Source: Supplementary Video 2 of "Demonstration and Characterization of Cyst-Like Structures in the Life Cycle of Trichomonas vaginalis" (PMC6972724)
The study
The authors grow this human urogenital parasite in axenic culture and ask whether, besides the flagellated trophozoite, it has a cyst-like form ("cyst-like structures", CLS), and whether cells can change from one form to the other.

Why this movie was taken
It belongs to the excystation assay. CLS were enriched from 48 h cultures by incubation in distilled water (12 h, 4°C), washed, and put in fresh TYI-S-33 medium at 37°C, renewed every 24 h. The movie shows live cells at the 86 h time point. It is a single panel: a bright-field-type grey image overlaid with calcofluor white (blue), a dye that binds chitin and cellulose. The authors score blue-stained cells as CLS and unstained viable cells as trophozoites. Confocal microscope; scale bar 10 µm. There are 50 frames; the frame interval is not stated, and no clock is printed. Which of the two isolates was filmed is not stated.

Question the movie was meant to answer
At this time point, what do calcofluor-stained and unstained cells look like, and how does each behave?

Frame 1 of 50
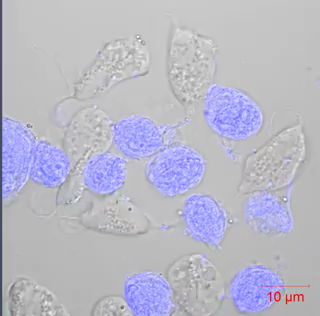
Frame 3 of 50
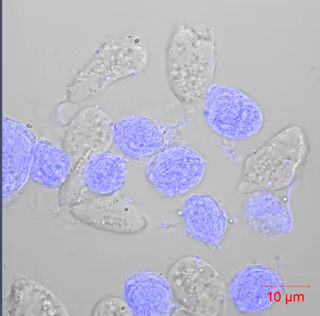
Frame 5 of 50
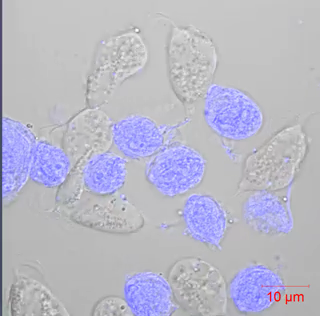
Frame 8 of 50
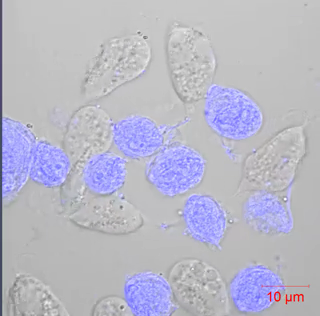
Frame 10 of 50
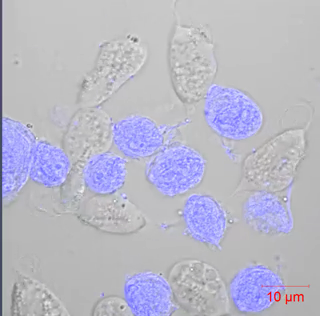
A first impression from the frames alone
Stained strands repeatedly meet the non-flagellated parts of motile trophozoites, and one strand swings away and returns. Seen: a bead-tipped strand from a central stained cell ends at the uppermost cell's tail in frames 1-13. It is deflected toward that cell in about frames 16-27 and returns to nearly its original position by frames 29-30, when the tail touches it again. Around frames 14-16 a fine line joins the rear of the trophozoite below the cluster to another stained strand. A third strand runs from the weakly stained cell to the spindle cell's flank. Inference: the strands could be elastic adhesive tethers, cytoneme-like protrusions or coated flagella of the stained cells, or membrane left behind by trophozoites that has picked up dye or polysaccharide. If trophozoites use them as anchors, this could help explain why beating cells barely travel. The upper cell's front and flagella arrive near the strand during its deflection, so simple pushing is an alternative, and crowding could produce chance contacts.

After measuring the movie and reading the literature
A dyed strand briefly tied to one swimmer
One thin dyed strand (1 of 6 marked in this field) on a motionless cyst-like Trichomonas cell is swept aside when a neighbouring swimmer's front arrives, then moves mainly when another swimmer's tail moves until the two separate, but dyed strands overall meet swimmers no more often than chance predicts.

Among motionless, calcofluor-stained Trichomonas cells and flagellated, unstained trophozoites, the first reader saw stained strands meeting three swimmers, one of them swinging away and returning.

The general claim does not hold up. Of six stained strand tips, 1, 2 or 3 lie near an unstained cell, depending on threshold, against 1.5, 1.9 or 2.4 expected by chance (p = 0.83-0.44; low power). The line below the cluster is unstained and visible in 8 of 50 frames. The spindle cell's strand persists in 50 of 50 frames without visible pulling. Video 1 has bead-ended stained strands that touch no swimmer and stay still (SD 0.16 px).

One strand of six does swing. Its bead stays in place for 14 frames, is displaced by up to 2.9 um by frame 17, and is back by 29-30, against under 0.3 px for static beads. A trophozoite's flagellated front occupies the gap in frames 16-21, and the bead moves toward it, so it seems hooked rather than pushed.

Hooking does not explain everything. Outside that visit, bead steps follow image change at the tail of the uppermost trophozoite (rho 0.69, 40 steps; 0.76 in frames 31-50), but not change at the visitor, two other cells or empty field. At frames 46-47 the tail withdraws and the bead steps 3.7 px to a new angle. In the next three steps the tail still changes strongly and the bead moves at most 0.6 px. This looks like a loose link that lets go. Against it: coupling is not significant in frames 1-14, the bead lies close to the measuring box in frames 23-28, a pale gap separates bead and cell, and flow could contribute more while the two are close.

Adhesion, tension, and the nature of the strand are untested: no label, no cutting, no frame interval. It may be an external flagellum, which the paper reports on stained cells, or a cytoneme-like projection. Anchoring of trophozoites is not needed to explain why cells stay in place.

The source paper does not describe strands in the text, figures and legends I read; Supplementary Fig 3d appears to show this field without comment. The nearest paper opened describes cytonemes joining parasites in clumps; swollen flagellar tips that connect cells are also known. What remains is one live case of a stained cyst-like cell's strand coupled to a trophozoite's tail and then released.

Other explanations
1. Hooking by A plus fluid flow or pushing from B, no adhesion (about 25%). For: onset at A's arrival; coupling uses step size, which flow could also give; visible gap. Against: after 46-47, strong tail changes move the bead only 0.3-0.6 px, though the gap is then larger, which weakens this point.
2. Load-bearing anchors that stop trophozoites travelling (about 5%). For: D's line (8 of 50 frames), E's strand (50 of 50). Against: contact at chance level; D does not leave when its line is not visible, nor B after release (only 3 frames remain); Video 1 cells stay put without visible strands.
3. Trophozoite-left membrane or debris that took up dye (about 15% for at least one strand; overlaps). For: D's connecting line is unstained; stained dots drift by. Against: strand 1 keeps its base on one stained cell for 50 frames.
4. Stained cells are dead or leaky, strands are flagellar remnants or retraction fibres: compatible with the main account, untested. The paper gives about 40% FDA-positive enriched CLS, and about 75% PI-positive after 24 h in water at 25 C.
5. Drift or splice artefact: excluded for strand 1 by static controls. Focus change is not excluded for D's intermittent line.

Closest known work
Nearest: PMC10270686 (opened, passages): T. vaginalis filopodia and cytonemes, up to 4.6 um, connecting parasites in clumps and touching any region of a neighbour. Same: thin strands of similar length joining cells. Left as new: a calcofluor-stained strand on a cyst-like cell, with live movement coupled to a trophozoite's tail and a release, in one case.
PMC8630684 (opened, passages): flagellar swellings, often at tips, connecting parasites; EM, no cyst-like cells.
PMC10747464 (opened, passages): clusters with fragile attachments, filopodia and cytonemes over 6 um; fixed cells.
PMC5607515 (opened, passages): pseudocysts adhere to HeLa cells with discreet membrane projections; host cells, fixed.
PMC13750659 (opened, passages): pseudocyst viability and comment on these CLS; strands not described in the passages read.

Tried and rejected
Chance-contact test came out against enrichment. Automatic B-rear contour tracking locked on wrong edges in many frames, correlations discarded. First tracking script failed. Background ridge spot (120,280) fell on a cell and was ignored; D-rear trace jumps at frame 47 and was not used. Vesicle template tracking covers only frames 1-16 and 23-28 (match 0.50 at 16, 0.64 at 28). Coupling is not significant in frames 1-14. A simple push by A was rejected because the bead moves toward A. Searches for trichomonad tethers or dying-cell projections found no matching report.

